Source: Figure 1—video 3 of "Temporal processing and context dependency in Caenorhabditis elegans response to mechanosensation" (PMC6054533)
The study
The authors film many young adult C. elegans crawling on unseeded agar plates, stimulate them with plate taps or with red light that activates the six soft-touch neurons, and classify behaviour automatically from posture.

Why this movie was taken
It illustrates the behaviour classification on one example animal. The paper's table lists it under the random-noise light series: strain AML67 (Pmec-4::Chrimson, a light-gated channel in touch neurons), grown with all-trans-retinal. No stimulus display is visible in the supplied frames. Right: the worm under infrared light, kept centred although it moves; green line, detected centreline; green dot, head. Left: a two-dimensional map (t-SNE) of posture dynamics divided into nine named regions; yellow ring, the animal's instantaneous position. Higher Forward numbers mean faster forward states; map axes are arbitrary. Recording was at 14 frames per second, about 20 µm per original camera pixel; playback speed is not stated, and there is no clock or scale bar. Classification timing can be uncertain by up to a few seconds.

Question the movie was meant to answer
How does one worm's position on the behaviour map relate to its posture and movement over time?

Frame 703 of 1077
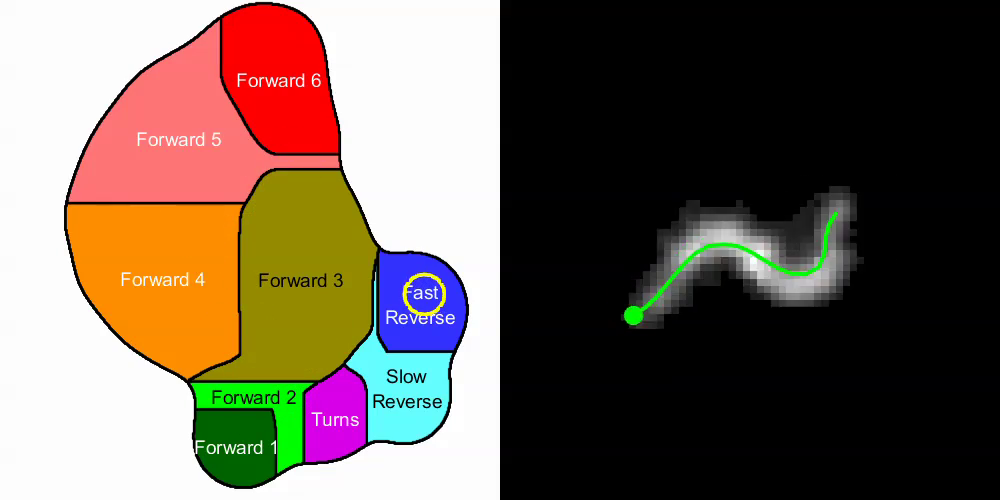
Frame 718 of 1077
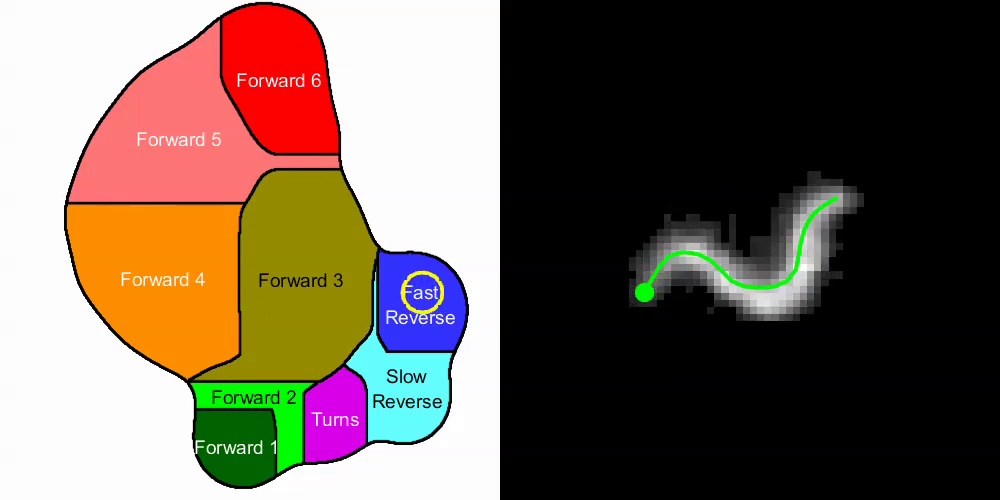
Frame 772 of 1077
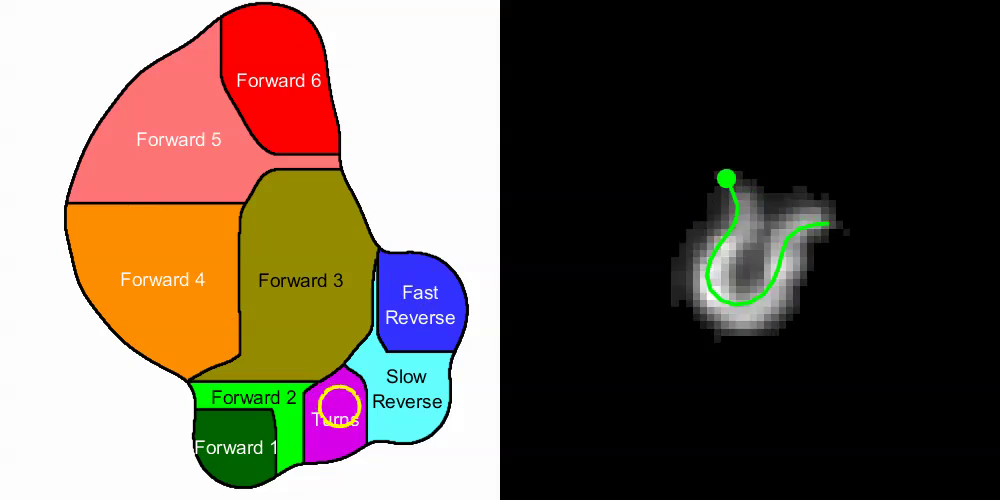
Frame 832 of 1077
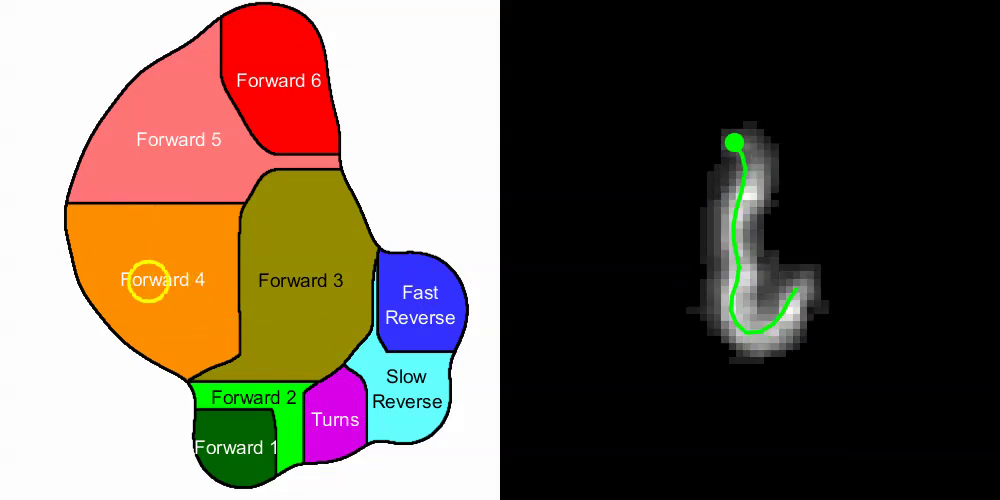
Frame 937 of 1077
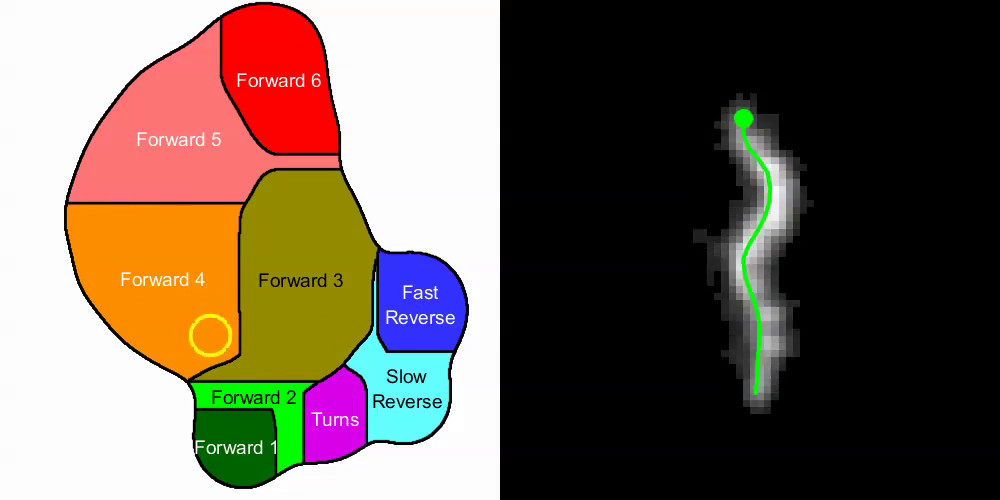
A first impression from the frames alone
The bend that forms each end-of-reversal hook starts as a sharp tail hook and travels headward. Seen: the rear bend sharpens to nearly a right angle by 703-706 (about 75% of body length), lies near 60% at 718 and 35% at 737, then stops and joins the new head bend to make the omega-like turn. In the second reversal a sharp tail hook at 1024 lies at about 60-65% at 1033, just ahead of midbody at 1048 and about 35% near 1060, where it nearly stalls as the front hook. In both cases the hook is visible about 35-40 frames before the wave stalls. An earlier same-side bend in each reversal ran off the head without stalling. Established: omega turns are usually described as starting with a steep head bend as forward movement resumes. Inference: the turn may be partly prepared during backing, as an unusually deep one-sided bend from posterior A-type motor neurons that is later caught in the front half. Alternatively the body simply follows the tail's path on agar and the stall falls there by chance. The notes describe the stalled bend but do not link it to its tail origin. There are only two cases, and the second is not seen to finish.

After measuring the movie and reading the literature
Backing worms' bends deepen before a turn
In two fast reversals of one worm, a deep bend that began at the tail slid to the front half and became part of a hook, but bends deepened on both sides, more bending was added near the head, and the same worm made an almost equally sharp turn without a tail hook.

What could not be tested comes first: whether a deep tail bend predicts a turn. Both hooks come from one worm, the second is cut off, and the other movies give no usable reversal-to-turn sequence.

The observation itself is real in 2 of 2 fast reversals. In a curvature kymograph, the bend that becomes the first hook appears near the tail by frame 691, is 97° at 75% of body length at frame 703, and travels headward at about 107° until frame 727. It then grows to 222° by frame 751 as bending of the same sign near the head merges with it. In the second reversal a 49° tail bend becomes 126° by frame 1035 and 183° in the front quarter at the last frame. Earlier same-side bends were only 33-46°. A skeleton from the grey image agrees in 11 of 12 frames, failing in the closed loop.

The interpretation needs trimming. Headward travel is how a backing worm moves. What needs explaining is the depth, and it is mostly not one-sided. The next opposite bend reached 112-125° in the first reversal. In the second it reached 97° against 126°, which leans the reader's way. In video 2, the largest bend deepened in 15 of 16 randomly chosen Fast Reverse clips (median 54 to 117°), against 2 of 16 Slow Reverse, 3 of 16 Forward 4 and 1 of 16 Forward 6 clips. Waves ran from one end in all 16; successive bends near that end deepened in 15, and both sides reached 90° in 14. That this end is the tail rests on the authors' label. Finally, the same worm turned 143° at frames 411-459 from a 34-53° bend already in front, so a tail hook is not required.

The best reading is a backward wave that deepens on both sides during fast reversal, caught where it is when direction flips, plus further bending at the head. The travelling bend gave about half of the final angle in the first case and about two thirds so far in the second. Transit and deepening are seen; active head bending, the neurons and any tail-specific programme are untested. Because sampled fast reversals may mostly end in turns, a turn-related ramp remains possible.

The source paper shows state maps, transitions and stimulus kernels, not bend depth. Broekmans and colleagues, the nearest paper opened, already describe deep turns as body wave plus head-curvature pulse, with bias during reversal; Donnelly and colleagues stress the head bend. What is left is tracing one tail bend into the hook and the two-sided ramp, neither found in the passages read. It is a modest addition to a known composition.

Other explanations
(1) Turn-specific one-sided preparation from posterior A-type motor neurons: ~12%. For: same side in 2 of 2 hooks; hook deeper than the next bend in reversal 2 (126 v 97°). Against: next bend as deep in reversal 1; both-sided depth in 14 of 16 video 2 clips; the f411-459 turn lacked it. Not tested directly.
(2) Passive track-following with a chance stall: compatible with transport and with the steady ~107°, so partly included in the best explanation. It does not by itself explain why successive bends deepen at the origin end. Slip could not be measured because the worm is re-centred.
(3) Turn bend made only at the head: contradicted in 2 of 2 fast reversals, where ~100-126° was present behind midbody first; closer to right for the f411-459 turn.
(4) Centreline, head-swap or splice artefact: ~3%. Continuous kymograph and agreeing grey skeleton; regular duplicates fit frame-rate conversion.

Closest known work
Nearest: PMC5030097 (Broekmans 2016, opened by passages). Deep turns are a superposition of body wave and head-curvature pulse; the wave progresses even during the turn; overall bending is already biased during the reversal. Left as new: following a single tail-born bend into the hook with its share of the angle (2 events), and the within-reversal deepening on both sides (15 of 16 clips); neither was found in the passages read.
PMC3614513 (Donnelly 2013, opened): omega turns start with a steep ventral head bend, follow longer reversals, and tyramine/SER-2 aids ventral bending. Differs: head origin stressed.
PMC13246447 (directed turning, opened): SAA oscillations scale up through reversals and SAAV activity improves prediction of turn direction. Differs: head circuit, not tail bends.
PMC11057871 (opened): kymograms of forward-backward-omega-forward; legend read, figure not seen, so it may already plot this.
PMC8932558 (opened): FLP-18 promotes head and body bending in the escape turn.
PMC5780044 (abstract only): A-type motor neurons drive backward oscillation.

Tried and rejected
One-sided hook as the general rule: not supported, though reversal 2 leans that way. Tail hook as a necessary step: rejected by one turn, f411-459. Hook-to-turn test in video 2 Turns: failed, coils break the skeleton and heads are unmarked. Video 1 inset: no clear deep reversal with turn. Dorsal or ventral side: no vulva visible. Checks crashed and are not used.

